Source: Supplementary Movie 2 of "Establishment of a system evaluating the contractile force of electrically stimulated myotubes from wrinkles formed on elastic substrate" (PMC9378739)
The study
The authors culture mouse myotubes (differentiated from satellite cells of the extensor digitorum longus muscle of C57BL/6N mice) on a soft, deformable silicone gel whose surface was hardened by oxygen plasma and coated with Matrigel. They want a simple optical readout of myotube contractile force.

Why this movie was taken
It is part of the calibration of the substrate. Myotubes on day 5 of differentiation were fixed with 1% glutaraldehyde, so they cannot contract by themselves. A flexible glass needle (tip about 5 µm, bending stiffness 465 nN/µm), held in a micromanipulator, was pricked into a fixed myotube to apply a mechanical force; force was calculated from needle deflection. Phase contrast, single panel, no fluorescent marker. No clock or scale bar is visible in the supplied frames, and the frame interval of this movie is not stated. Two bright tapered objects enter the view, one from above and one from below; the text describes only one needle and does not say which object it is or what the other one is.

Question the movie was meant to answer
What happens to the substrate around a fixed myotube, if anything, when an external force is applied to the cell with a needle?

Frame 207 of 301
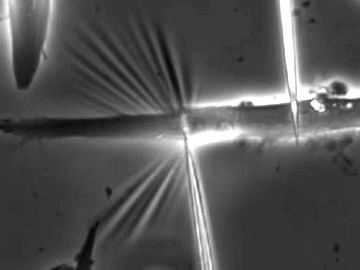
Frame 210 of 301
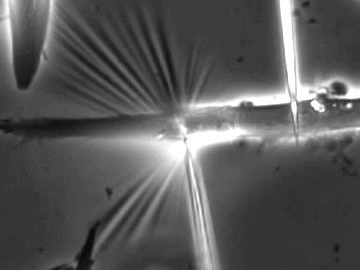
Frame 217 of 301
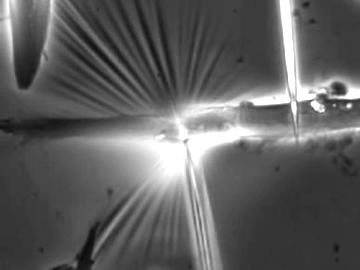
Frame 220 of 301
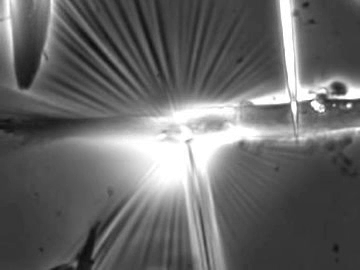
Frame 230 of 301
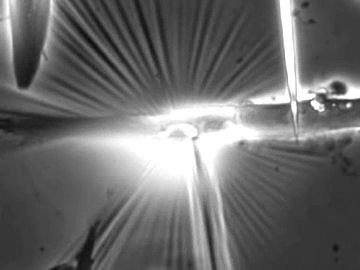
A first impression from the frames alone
The loading mode switches: a one-sided fan loses its frontal folds, then becomes an almost complete radial ring while the tip hardly advances. Seen: through the long hold the folds fan mainly backward, with short steep ones ahead on the needle's side. By 206 the short frontal folds are gone while the rear folds lengthen. From 210 to 230 new folds fill nearly all directions as the halo spreads and the shaft defocuses, but the tip moves little until the last frames. Established: in-plane pushing of a stiff skin on a soft base gives a polarised pattern, whereas drawing it toward a point gives radial spokes by hoop compression. Inference: the load became largely vertical, most likely lifting. Fold geometry may therefore report force direction as well as size, and the longest folds here should not be read as a larger axial contraction force.

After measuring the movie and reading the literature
Lifting the needle turns fan-shaped wrinkles into a ring
In one movie, when the needle hooked into a fixed muscle cell is lifted away at the end of the test, the fan of wrinkles in the soft gel loses its short front folds and then spreads into an almost full ring, while the needle's sideways position barely changes.

What is missing comes first: this is one event in one myotube, there is no z-imaging or calibrated upward pull, and none of the other three movies contains a needle. The fold change is seen; its cause is inferred.

A glass needle hooked into a fixed muscle cell drags it along its axis, and the gel's stiff skin buckles into a mostly backward fan with a few short folds ahead. Near the end the pattern changes as the first reader said. The short frontal folds fade in place between frames 198 and 204, contrast falling from about 10 to 1 with no saturated pixels, while the shaft stays at 208.5 px. The rear folds then lengthen, and new folds appear above-ahead (1 to 5-6) and below-ahead (0-1 to 7-8) until the visible gel is nearly ringed. The centre is hidden by the halo.

Gel specks give a separate test. My first set was chosen after looking, so I repeated it with rules fixed beforehand: 11 of 12 well-tracked specks moved toward the site by a median of 1.0 px, against 7 of 14 in the hold. Keeping badly tracked specks as well removes the effect (15 of 22, p=0.48), and at 204-206, when the frontal folds had gone, there was none (7 of 13). The convergence therefore explains the ring, not the first stage.

The best cause is lifting. Blur grows, jumps at tear-off and reverses as the needle refocuses over the cell without making folds. Opened afterward, the paper says wrinkles vanished 'when the needle was moved upward'. The reader's 'largely vertical' goes further than the evidence: the mean axial offset stayed near 2.6-2.8 px, and the shaft recoiled about 20 px at 231, so axial load probably remained, though its constancy is only approximate.

The caution against reading the longest folds as more axial force is reasonable for these frames. It does not touch the published example, since Fig. 2 traces the hold-phase fan. I cannot say how the other cells behind the 32 points were scored.

The nearest opened paper, PMC5666232, already explains radial wrinkles under a normal point load, and PMC9010416 already uses wrinkle geometry as a qualitative guide to in-plane force. What remains is one example of the fan-to-ring change on a cell assay, which I did not find described in open papers. It comes from an ordinary needle withdrawal and carries a modest, untested lesson: a vertical pull may lengthen folds.

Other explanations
(a) Needle pressed down harder (0.04). It would also give radial folds and inward specks. Against: the paper's text; the freed shaft is most out of focus, then refocuses over the cell without making folds.
(b) Axial force simply rose (0.04). For: late shaft shift of 3-5 px. Against: in 2 of 2 lateral steps tested (62-65, 93-97), specks on both sides moved the same way with no convergence, and the frontal folds strengthened; specks ahead moved backward at 225. The frontal folds faded with the shaft still.
(c) Focus or glare artefact (under 0.03 for the ring). For: the halo saturates the centre and may displace specks optically. Against: new folds lie in unsaturated gel and the frontal box had no saturated pixel.
(d) Stage drift or splice (under 0.02). Against: specks on opposite sides move oppositely; the big frame change at 231 is the tear-off, after which specks relax gradually.
(e) Load became mainly vertical, axial part largely gone before 231 (about 0.2). Against: mean offset and recoil; not excluded without force measurement.

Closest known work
PMC5666232 (opened), nearest: a normal point load on a floating elastic sheet draws material inward, makes hoop stress compressive and gives radial wrinkles; extended in discussion to elastic foundations. Same: the ring mechanism. Differs: liquid, indentation, no lateral preload, no cell.
PMC9010416 (opened): wrinkle force microscopy; wrinkle length correlates with traction and wrinkles lie mostly perpendicular to its principal direction; geometry called qualitative. Same: fold geometry informs on force direction. Differs: in-plane traction of live cells; the passages read do not treat vertical pull.
PMC9378739 (source, opened).
PMC9565707 (not opened, abstract in search results): loading history affects film wrinkle patterns in simulation.
Left as new: only the fan-to-ring change, frontal folds lost first, when a lift is added to a lateral load on a gel-wrinkle cell assay, in one example. Searches 16-18, 27-30, 35 and 36 found no such report; the source's needle references 20 and 21 were not read.

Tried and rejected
The 16-speck set was picked after viewing 24 tracks, so I reran with fixed rules; the result held with a tracking-quality cut and failed without one. Fixed-frame angular profiles were contaminated by shaft and halo. A 10 px search made the axial offset seem to halve at 229-230; with 7 px the specks stayed at their 228 positions until 231, so it was a template mismatch. The intensity centroid at y=235 was dragged by the halo; edge midpoints were used. Release statistics in a check are spoiled by outliers. The frontal arc at r=42 missed the folds; a fold-aligned projection finds them and the close-ups agree.

